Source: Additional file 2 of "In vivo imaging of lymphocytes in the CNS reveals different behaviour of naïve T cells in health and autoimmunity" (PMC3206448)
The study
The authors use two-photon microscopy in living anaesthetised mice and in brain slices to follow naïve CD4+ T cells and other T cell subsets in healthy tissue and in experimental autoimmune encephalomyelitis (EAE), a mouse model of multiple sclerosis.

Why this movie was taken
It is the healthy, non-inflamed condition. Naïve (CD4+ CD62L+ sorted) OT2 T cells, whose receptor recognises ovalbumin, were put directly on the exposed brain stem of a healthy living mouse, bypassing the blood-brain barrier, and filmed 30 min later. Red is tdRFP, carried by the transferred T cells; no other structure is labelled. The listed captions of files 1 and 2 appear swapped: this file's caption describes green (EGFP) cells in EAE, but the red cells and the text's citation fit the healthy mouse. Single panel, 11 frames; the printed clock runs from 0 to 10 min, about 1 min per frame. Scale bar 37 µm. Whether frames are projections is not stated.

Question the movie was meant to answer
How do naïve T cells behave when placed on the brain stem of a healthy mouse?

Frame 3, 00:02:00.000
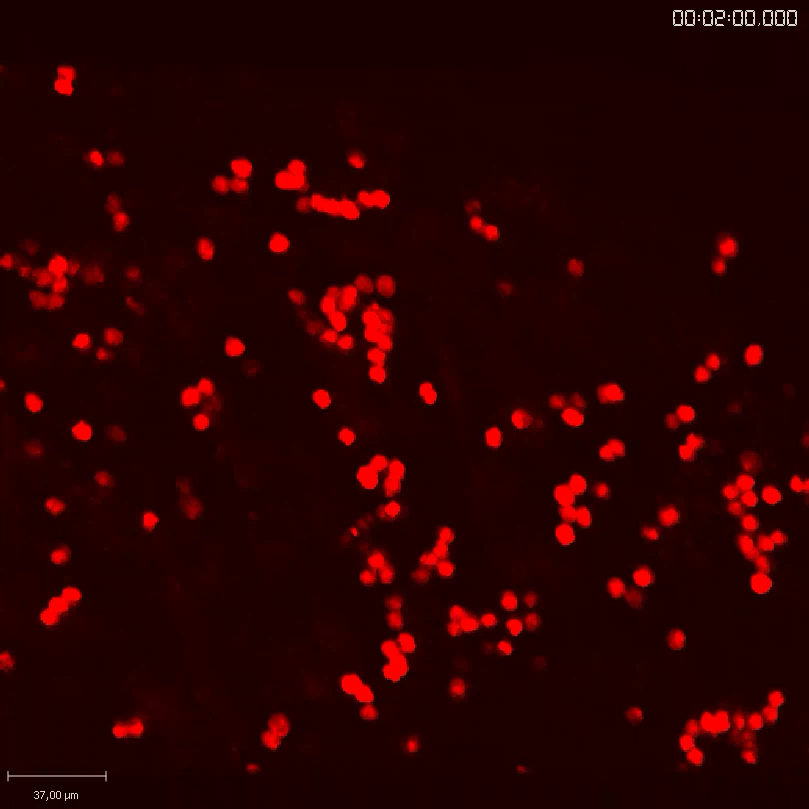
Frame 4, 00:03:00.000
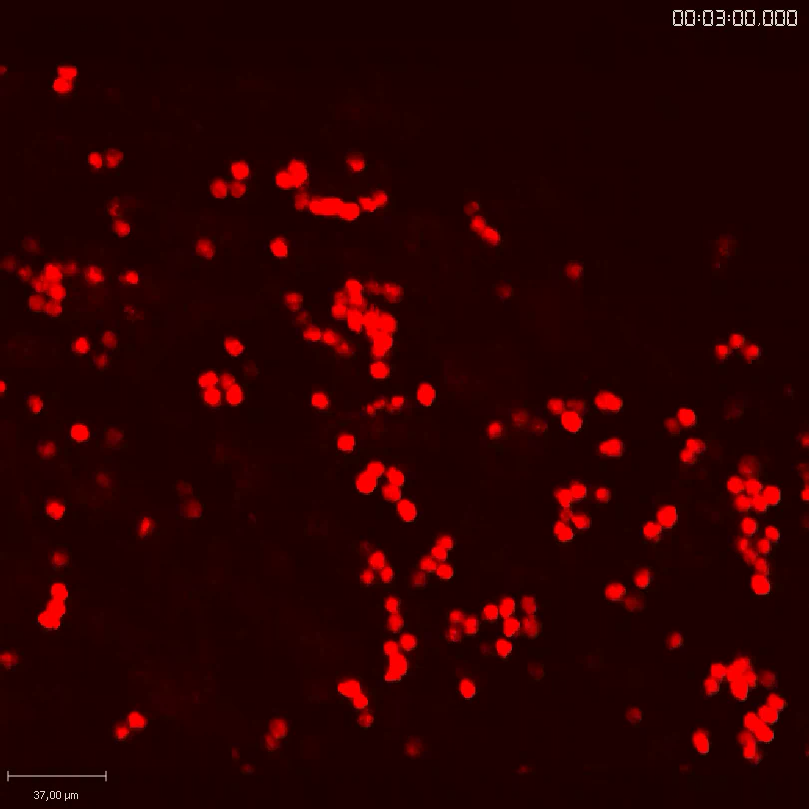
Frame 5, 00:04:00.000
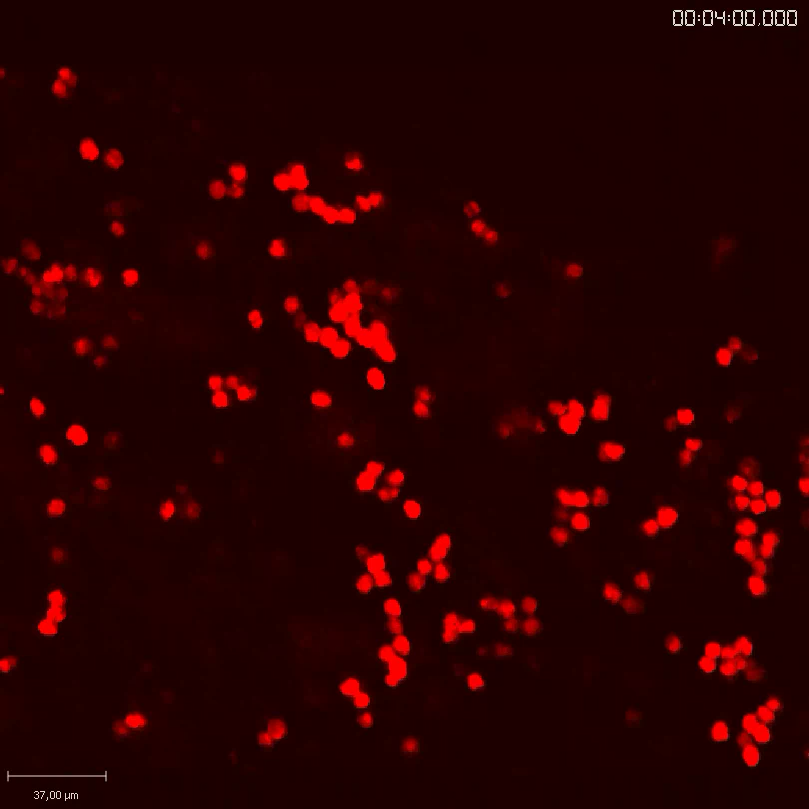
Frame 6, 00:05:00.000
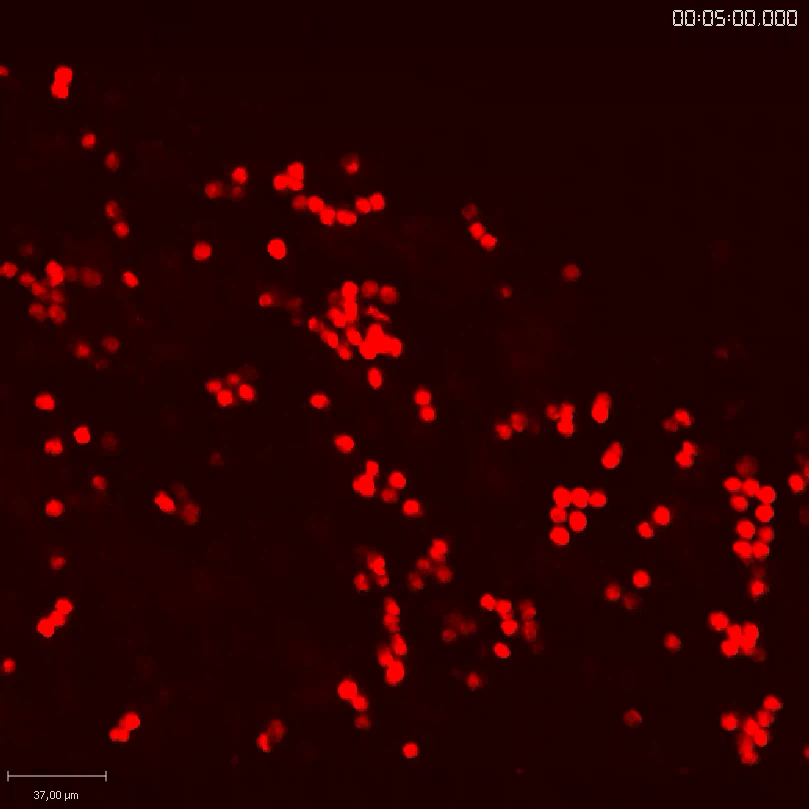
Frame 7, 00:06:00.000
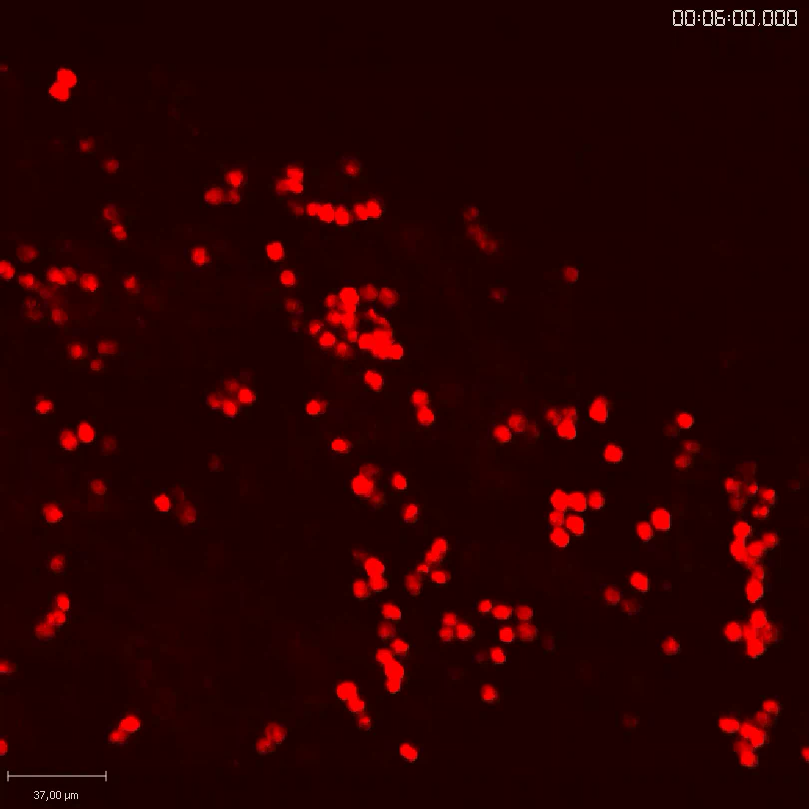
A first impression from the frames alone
A clump travels as one body past a fixed group, then turns sideways at a second fixed group. Seen: a clump of several round cells passes the resident lower-right group, apparently leaving one cell behind. It climbs until it lies just below the tall group (frame 7), then shifts about 15 µm mostly sideways (frame 8) and is almost gone by frame 9. The groups it passes hardly move. It loosens and tightens on the way but does not disperse. Inference: cell-to-cell adhesion within the clump exceeds its adhesion to the tissue, and the tall group may have acted as an obstacle. Naïve T cells usually migrate singly, so a cohesive travelling clump is unusual. It could be a carried aggregate, cells stuck to an unlabelled moving cell or strip of debris, or, less likely, true collective migration.

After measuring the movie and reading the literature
Loose T cell clump drifts past stuck cells
In one movie of a healthy mouse's brain stem, one clump of roughly five to eight T cells that had been placed there slid past neighbours that stayed still, most likely a loose aggregate carried by fluid and not cells crawling together.

Naive T cells were put directly on a healthy brain stem. Most lie in fixed singles and groups. The first reader saw one clump travel among them, and it is there: one clump, in one movie, at seven successive positions.

Not tested: fluid flow, adhesion and depth. The cause is therefore inferred, and the other two movies, with EAE and other cells, cannot test it.

Seen. The clump enters at the lower edge in frame 2, one frame earlier than stated, overlaps the lower-right group in frame 3, and lies below the tall right group in frame 7. It then shifts 13 µm right and 7 µm up to the field edge. Its steps are 7-24 µm per minute, the field's median 0.9-1.6 µm, and the field drifts the opposite way. Neighbouring fixed cells stay put. Over frames 4-8 its area and summed signal vary by 3-5%, as for a resident group, although saturation weakens the second test. Its outline exceeds the 95th percentile of unrelated groups in two of four links, and a turn is clear in only one of four. Identity is likely, least secure between frames 3 and 4. One cell is left behind, moves up and right, and stops on the lower group. The clump's loss at frame 9 reflects the edge and a spreading loss of the imaged volume.

Inferred. A loose aggregate carried by fluid fits best. Of 251 isolated single-cell steps elsewhere, 29 were 3-11 µm and 21 of these point up and right, as the clump does. They come from about nine places, not 29 independent cells; eight point elsewhere, and one slow single could be crawling. Two chains of thin slices look like cells moving during the scan. The authors say of this experiment that cells stuck to the surface or were flushed away with the perfusion. Carriage by an unlabelled cell or debris is possible. Collective migration is unlikely but not excluded, since speeds overlap crawling and a shared direction might be a shared cue.

The clump held together better than it held to the tissue; that describes this clump and does not measure adhesion, because applied cells may already be clumped. The tall group as an obstacle rests on one turn that began a step earlier.

No source figure shows this experiment, and the text does not describe a clump. Flushing of weakly adherent T cells by CSF is known, as is lymphocyte clustering at low matrix adhesion. What is left is one ordinary instance of a carried clump.

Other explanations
1. Aggregate carried by, or stuck to, an unlabelled moving cell or debris: about 12%. For: only red recorded; curved path. Against: single cells elsewhere share the direction (21 of 29). Not tested.
2. Active collective migration: about 4%. For: 0.12-0.40 µm/s overlaps the paper's naive-cell means of 0.13 in EAE and 0.17 in lymph node; a shared direction could also be a shared cue. Against: round cells, immobile neighbours, uneven steps. Not excluded.
3. Different cells exchanged between depths: about 7%. For: 1-min sampling; 2 of 4 shape links are within the range of unrelated groups; frame 3->4 is weak (24 µm, overlap). Against: area and sum hold at 5 successive places, and only 2 other new objects of this size class appear in the movie.
4. Field drift or tissue sliding: about 2%. Against: drift is opposite; neighbours stay put.
Obstacle by the tall group: n = 1 event; the turn begins a step earlier and contact in depth is unknown. Cannot tell.
Cell-to-cell adhesion above tissue adhesion: holds as a description of this 1 clump; adhesion itself was not tested.

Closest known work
PMC3206448 (source, opened in full): same movie; says cells were flushed away. Left as new: the clump, its constant size and one shed cell.
PMC5116921 (review, opened at passages): less adherent effector T cells are flushed from leptomeningeal fibres by CSF flow. Nearest principle; differs in effector cells, EAE, no clump.
PMC5895587 (opened at passages): B lymphocytes on collagen IV cluster with collective coordination, fibronectin favours single motility. Same adhesion balance; differs in being in vitro, B cells, active.
PMC6143661 (opened at passages): activated CD8 T cells aggregate through LFA-1/ICAM-1 in tumours. Same clumping; not naive, not described as travelling.

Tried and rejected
Field drift as cause: opposite direction. Shape match as proof of identity: only 2 of 4 links exceed the 95th percentile of unrelated groups. Tumbling as a general claim: clear in 1 of 4 links, so narrowed. Direction of all fast spots: 100 matched steps, resultant 0.34, contaminated by dense groups; replaced by isolated spots. Automatic sizing of the sliced trails merged them in frame 4; judged by eye instead. Other movies as controls: other cells and conditions. Nine searches found no travelling clump of naive T cells on CNS (33 and their lists); the search covers only open papers' titles and abstracts.

